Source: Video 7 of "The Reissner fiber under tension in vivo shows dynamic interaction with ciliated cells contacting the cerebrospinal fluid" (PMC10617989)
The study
The Reissner fiber is a thin acellular thread, made of the glycoprotein SCO-spondin, lying in the fluid-filled central canal of the spinal cord. The authors image it in living zebrafish larvae and cut it with a laser to study its mechanical properties and its relation to the ciliated cells around the canal.

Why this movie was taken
It is one of three example recordings (Videos 7-9) of a focal cut with a pulsed UV laser. The larva is 3 days old, paralysed, side-mounted and triple transgenic: sspo-GFP labels the fiber; pkd2l1:GCaMP5G (calcium sensor) and pkd2l1:tagRFP label cerebrospinal fluid-contacting neurons. One greyscale panel, apparently contrast-inverted (signal dark); the channel is not stated. Rostral left, dorsal top. Spinning disk at 40 Hz; the caption says 25 s, but the printed clock runs from 0 to 37, apparently seconds, so the file may be subsampled. The laser was triggered manually during acquisition; its exact time and site are not given. Scale bar 5 µm. Which of the three examples this is, is unsure.

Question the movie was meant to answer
How does the fiber behave when it is cut by laser, and on what time scale?

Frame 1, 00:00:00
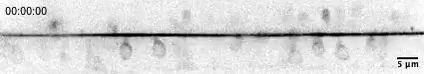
The Reissner fiber is intact and stretched almost perfectly straight along the central canal, a first hint that it is under tension, although straightness alone cannot prove it. This thread of SCO-spondin is known from other work to be secreted mainly by the subcommissural organ in the brain, with an early contribution from the floor plate, and to grow caudally through the cerebrospinal fluid while motile cilia beat around it.

Below it lies a row of pear-shaped cells tapering toward the canal, with fainter ones above: these are the ventral and dorsolateral CSF-contacting neurons, whose apical extensions reach into the fluid. Fiber and neurons appear together, so this is probably the green channel, with sspo-GFP in the fiber and GCaMP5G in the cells. Several somata show a rim around a paler centre, as expected for a sensor largely excluded from the nucleus, but one frame cannot tell how active they are. In other studies, these neurons need the fiber to sense spinal curvature.

The cut tests whether the fiber stores tension: a taut thread should recoil, while a slack one should stay put. Paralysis removes muscle-driven bending. The fiber's fainter rostral stretch probably leaves the focal plane, since the thread remains continuous there.

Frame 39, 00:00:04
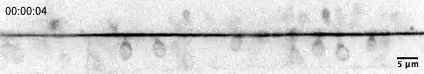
The fiber has not been cut yet. Over about four seconds it stays continuous and straight, with no sideways excursion that stands out from noise, so this stretch serves as the baseline for any recoil. The steadiness suggests that the forces acting on the fiber here, including drag from cilia-driven fluid flow, are balanced or too weak to bend it visibly. Tension would explain that, but so would a stiff thread or one held by contacts along the canal. Only the cut can begin to separate these.

The CSF-contacting neurons also keep their positions, as expected in a paralysed larva. Their signal varies only slightly, within the frame-to-frame noise, so no clear calcium transient can be claimed. If this is the GCaMP5G channel, as seems likely, the cells are close to a steady level while the fiber is intact, although small or brief events could be missed.

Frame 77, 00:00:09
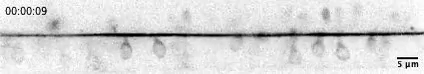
The fiber is still uncut and keeps the same straight course through the canal, so the undisturbed baseline now spans about nine seconds. This longer stability argues against slow sagging or drift on a scale of seconds, but it does not distinguish tension from stiffness or lateral contacts. Sliding of the fiber along its own axis cannot be excluded either: it has few distinct marks to follow, and its fainter rostral stretch probably reflects focus rather than a fixed feature of the material.

The CSF-contacting neurons stay in place on both sides of the canal. The dorsal rostral cell varies only within the flicker between frames. The second rostral ventral neuron, however, gains about 8% in signal near clock 8 and holds it for more than a second, while the neuron beside it stays level. That is probably weak spontaneous calcium activity, which ventral CSF-contacting neurons are known to show in embryos (PMC6143598).

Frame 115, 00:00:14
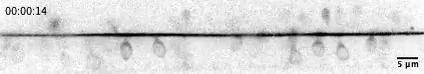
The fiber is still intact and has not visibly moved, extending the uncut baseline to about 14 seconds. It stays continuous and straight between the two rows of CSF-contacting neurons, with no gap, kink or retreating end, so nothing yet separates tension from stiffness or lateral support.

A small spot just dorsal to the fiber, at the caudal end of the view, also holds its place. In zebrafish embryos, cilia drive fluid through the central canal at up to about 5 µm/s (PMC6989091), so a freely suspended particle would probably have drifted away. The spot is more likely anchored to a cell or the canal wall, and it gives a local landmark for judging fiber movement.

The neurons keep their positions but are not all silent. The second rostral ventral neuron sinks back to its earlier level by about clock 12, and a long-necked caudal ventral neuron begins a small rise near clock 13. These slow, unsynchronised changes probably report weak spontaneous calcium activity while the fiber is intact; the rostral dorsal cell only flickers.

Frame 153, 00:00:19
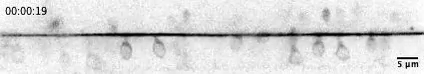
The fiber remains uncut and holds the same line, so the baseline now reaches about 19 seconds with no gap, kink or recoil. One stretch of fiber, between the apices of two caudal ventral CSF-contacting neurons, looks slightly thinner and paler and stays beside the same cells throughout. If that reflects the material itself, the fiber is not sliding appreciably along its axis. It could equally come from focus, or from apical neuronal signal adding to the fiber on either side, so this is only weak evidence.

These neurons keep their tapered necks directed at the canal, with signal concentrated on the apical side of the soma. The necks seem to meet the fiber, but light microscopy cannot tell physical contact from close apposition or overlap in depth. The long-necked caudal ventral neuron gains roughly 10% near clock 14, partly relaxes, and rises again from about clock 18, while most ventral neurons stay level. Such a change in single cells fits spontaneous calcium activity rather than bleaching or a shared focus drift. Fiber tension remains untested.

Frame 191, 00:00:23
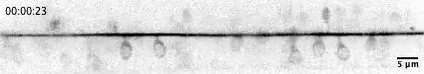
The fiber is still intact at 23 seconds and has neither shifted nor opened a gap, so the cut has not yet taken effect here and tension remains untested. When the cut comes, its timing will be only coarsely resolved, because the file holds about eight frames per printed second: any recoil faster than roughly an eighth of a second would fall between frames.

The two rostral ventral CSF-contacting neurons also hold their shape. Each keeps its signal as a cap between the neck and a paler, rounded basal region, which is probably the nucleus, so the cap is most likely apical cytoplasm holding the sensor. The second of them strengthens by about 10% around clock 20 to 22 while the first stays level. The long-necked caudal ventral neuron climbs further, peaking near clock 21 about 25% above its starting level before easing. Lasting seconds and differing from cell to cell, these rises are probably spontaneous calcium activity, seen with the fiber still in place. The necks stay aligned with the same stretch of canal, giving no sign that the fiber is pulling on the cells.

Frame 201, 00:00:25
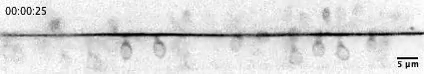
The fiber is still uncut and under the same balance of forces: it runs unbroken and straight past the CSF-contacting neurons, with no gap, recoil or sideways shift. Its tension therefore remains untested.

The second rostral ventral neuron keeps its neck pointed at the same stretch of fiber. The neck looks sharper in some moments than others, but this comes and goes with the noise, so it shows neither pulling by the fiber nor a calcium transient. The apical extension is probably held in place by the cell's junctions with its neighbours at the canal wall, as in other epithelia, so a steady neck does not show whether it is attached to the fiber.

The clock has already reached the 25 s given as the recording's length, and the movie continues. The printed seconds may therefore not be true seconds, and any recoil time read from them will need caution.

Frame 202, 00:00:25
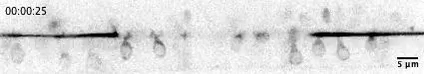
The fiber has been severed and its two ends have sprung apart, direct evidence that it was under tension. Between one stored frame and the next, a gap of roughly 45 µm by the scale bar opens along the canal. A focal cut is unlikely to destroy that much material, and bleaching would not thicken the stumps; both ends are thicker than before and carry about 1.4 to 1.6 times more signal per length, as expected if stretched SCO-spondin shortens and compacts. The stumps remain on the canal axis without coiling. No frame shows the laser shot, which marks the cut in Videos 8 and 9, so the true duration of this first step is uncertain.

The CSF-contacting neurons stay in place. Small spots along the emptied canal, several at neuronal necks, are probably apical extensions previously hidden by the fiber. Two far-rostral ventral neurons strengthen by about 30 to 50% and two caudal ones by about 20%, while most dorsal cells do not. That fits calcium entry better than a shift in focus, and three of the four still lie beside fiber.

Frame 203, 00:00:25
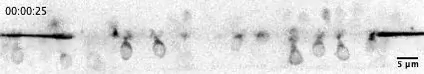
The severed fiber is still recoiling, so its release from tension is rapid but not instantaneous. One frame later the gap widens from about 45 to 73 µm: the caudal stump retreats roughly 15 µm and the rostral one roughly 11 µm, both along the canal axis. Drag from the fluid, internal friction in the SCO-spondin or transient contacts with cells could each spread the recoil over time.

The caudal stump has now passed two ventral CSF-contacting neurons, exposing compact spots at the tops of their necks. This supports reading such spots as apical extensions previously hidden by the fiber, and the cell bodies stay put as it leaves. A stronger spot remains where the rostral stump ended, either a dorsal cell's extension or a stuck fiber fragment.

The neuronal response is spreading. The far-rostral ventral neuron strengthens further, and nearly all well-focused ventral neurons, inside and outside the gap, are now 10 to 80% above their pre-cut signal. Their caps, necks and apical spots strengthen together, so this is probably a shared calcium rise. It reaches rostral cells whose fiber has not yet withdrawn, so the passing stump end is not its only trigger.

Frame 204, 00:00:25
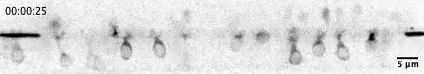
The cut fiber is still shortening, but the recoil appears to be losing force: in this step the gap grows from about 73 to 89 µm, with each stump retreating only 7 to 8 µm. The caudal end has slowed most, after its earlier 15 µm, provided the compared intervals are equal. That fits stored tension being spent against drag or internal friction. Both ends retreat along the canal without buckling, and the thick rostral stump appears to slide as a unit.

As the caudal stump withdraws, it leaves behind a dense, irregular spot that stays in place at the top of a faint ventral soma. This is probably that neuron's apical extension with raised calcium, because the soma beneath it is also about 40% stronger than before the cut; a torn fragment of fiber is less likely. The landmark spot dorsal to the fiber has not followed the stump, supporting its anchorage to the canal wall or a cell.

The ventral neurons hold position and remain near the peak of their shared rise, the far-rostral one still climbing. Most dorsal cells change little, so the response is mainly ventral.

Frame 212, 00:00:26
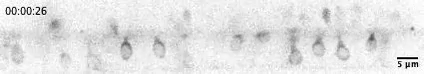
The severed fiber has now retracted out of view at both ends, so the released tension has opened a gap of at least 100 µm, the full length of canal shown. The caudal stump left first. The rostral one follows within about three quarters of a printed second of the first gap, still straight and thick, in ever shorter steps: after roughly 11 and 8 µm it covers only about 5 and 3 µm per frame. Each step is about 0.6 to 0.7 of the one before, as expected for an elastic thread relaxing against viscous drag or internal friction, and it suggests that this end was close to rest as it left.

The landmark spot stays behind, again suggesting anchorage.

The dense spots left by the stumps fade in place within about half a printed second, and the caudal one settles into a neuron's ordinary apical cap. The ventral somata fade together, rostral and caudal alike, but more slowly, most losing about half of their rise by now. A falling calcium transient explains this better than lodged fragments, though the dense rostral spot could still be dispersing fiber material.

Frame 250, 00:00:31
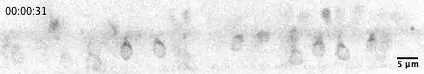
The severed fiber stays out of view: for about five printed seconds neither end springs back or drifts into this stretch of canal. The recoil has therefore not reversed on this time scale, as expected once tension is released and nothing pulls the ends together, although whether the stumps have come to rest is unseen. A faint, diffuse haze persists along the canal. A similar haze in Video 8 partly refills after being bleached at the cut, so some of it is probably soluble SCO-spondin in the fluid rather than only out-of-focus apical extensions.

The shared rise in the ventral CSF-contacting neurons finishes fading without any cell moving. Their signal falls along similar curves, with time constants of about 1 to 1.7 printed seconds, and is close to level by about clock 29. One synchronous, smoothly decaying event is what calcium being cleared after a brief entry would look like. Bleaching alone would not produce it, since most dorsal cells show only a slow decline. The anchored landmark spot remains, so the canal lining itself is not visibly displaced.

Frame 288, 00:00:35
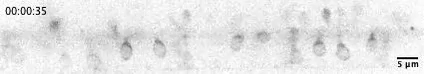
The canal stays empty of fiber, now for about ten printed seconds after the cut, and the system has settled into a new steady state: no stump re-enters and no thread re-forms between the CSF-contacting neurons. Rapid replacement would not be expected, since the fiber is assembled over hours during development from newly secreted SCO-spondin.

The neurons keep their positions to within about a tenth of a micrometre, with unchanged tapered necks, so losing the fiber's tension does not visibly deform them or the canal wall. Their signal has levelled off slightly below its pre-cut value, probably through bleaching and the loss of the fiber's own glow. The rostral dorsal cell again changes only in texture, and a faint caudal ventral soma becomes harder to outline, but both changes are close to the flicker. This plateau fits calcium having returned to rest. The slow rises that a few ventral neurons showed before the cut do not recur clearly, but the window is too short to say that losing the fiber silences them.

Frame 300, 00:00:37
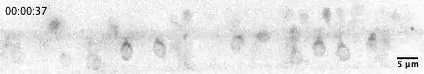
The canal stays free of fiber to the end of the recording, about 12 printed seconds after the cut, so the recoil does not reverse in this stretch. The CSF-contacting neurons keep their places and apical caps. The faint caudal ventral soma that had become hard to outline is partly visible again, so its earlier loss was flicker. The rostral dorsal cell only varies in texture, and no neuron shows a clear new calcium transient.

Taken together, the fiber behaves as a thread under axial tension: steady while intact, then retracting lengthwise in both directions, out of view within about three quarters of a printed second and slowing as it goes. The ventral neurons answer the cut with one shared, brief rise, probably calcium. The canal lining is not visibly displaced, so any contacts with cells were too weak, or broke too easily, to hold the fiber here. True speed remains uncertain because the clock disagrees with the caption. Distances may be underestimated too: by the scale bar the somata are only 3 to 4 µm across, small for these neurons.

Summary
The Reissner fiber, a thread of SCO-spondin, spans the central canal between rows of CSF-contacting neurons whose apical extensions point toward it. From clock 0 to about 25 s it stays continuous and straight, varying sideways by only about 20 nm, while a few ventral neurons show slow, weak rises, probably spontaneous calcium activity. At clock 25 the cut releases stored tension: a gap of about 45 µm is open in the first cut frame, then widens to about 73 and 89 µm in the next two. Both thickened stumps retreat along the canal axis without coiling, and both leave the roughly 100 µm of canal in view within six frames. The rostral end slows steadily, covering about 11, 8, 5 and 3 µm per frame, as if tension were being spent against drag or internal friction. The neurons keep their positions, so the fiber leaves without visibly dragging the canal lining. At least eight ventral neurons along the whole view strengthen together by about 20 to 80% within three frames of the cut and fade over a few printed seconds, probably a calcium response; most dorsal cells barely change. No fiber returns by clock 37.

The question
The movie clearly answers how the fiber behaves and partly answers how fast. Once cut, it recoils lengthwise in both directions, showing that it was under axial tension; the straight fiber at 0 and 14 s, the open gap at 25 s and the empty canal at 26 s show this. Both ends leave view within about three quarters of a printed second, and the rostral end relaxes with a time constant of roughly two frames, a quarter of a printed second. True speed is uncertain because the clock disagrees with the caption, the file may be subsampled, and no frame shows the laser shot, so the exact cut time and site are unknown. The stumps' final rest is unseen, so total recoil cannot be measured. The other examples recoil far less per frame: in Video 8 the first gap is about 15 µm and the caudal stump then creeps away over dozens of frames. The speed seen here is therefore not typical of every cut.

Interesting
1. The stumps look thicker than the intact fiber and carry about 1.5 times more signal per length. Stretched SCO-spondin may widen as it shortens, storing energy along its length. Fairly sure of the thickening, since nearby cells neither move nor lose focus; less sure of the cause. Test: bleach evenly spaced marks before cutting and measure local strain and width.

2. Ventral CSF-contacting neurons across the view share one brief rise at the cut, including rostral cells whose fiber has not yet withdrawn. Sudden fiber sliding or loss of tension might open mechanosensitive channels. In Video 9 only cells close to the shot respond strongly, so direct laser effects also exist. Fairly confident that calcium rises, low confidence in the cause. Test: image GCaMP against tagRFP, with off-target laser shots and *pkd2l1* mutants.

3. Apical spots, and one dorsal to the fiber, stay put as it leaves. Contacts may be absent, weak or easily broken; the dorsal spot may be anchored material. Confident they stay, fairly sure that most at neuronal necks are apical extensions. Test: label apical membrane and cilia separately, and image fiber-cell contacts during slower, partial cuts.

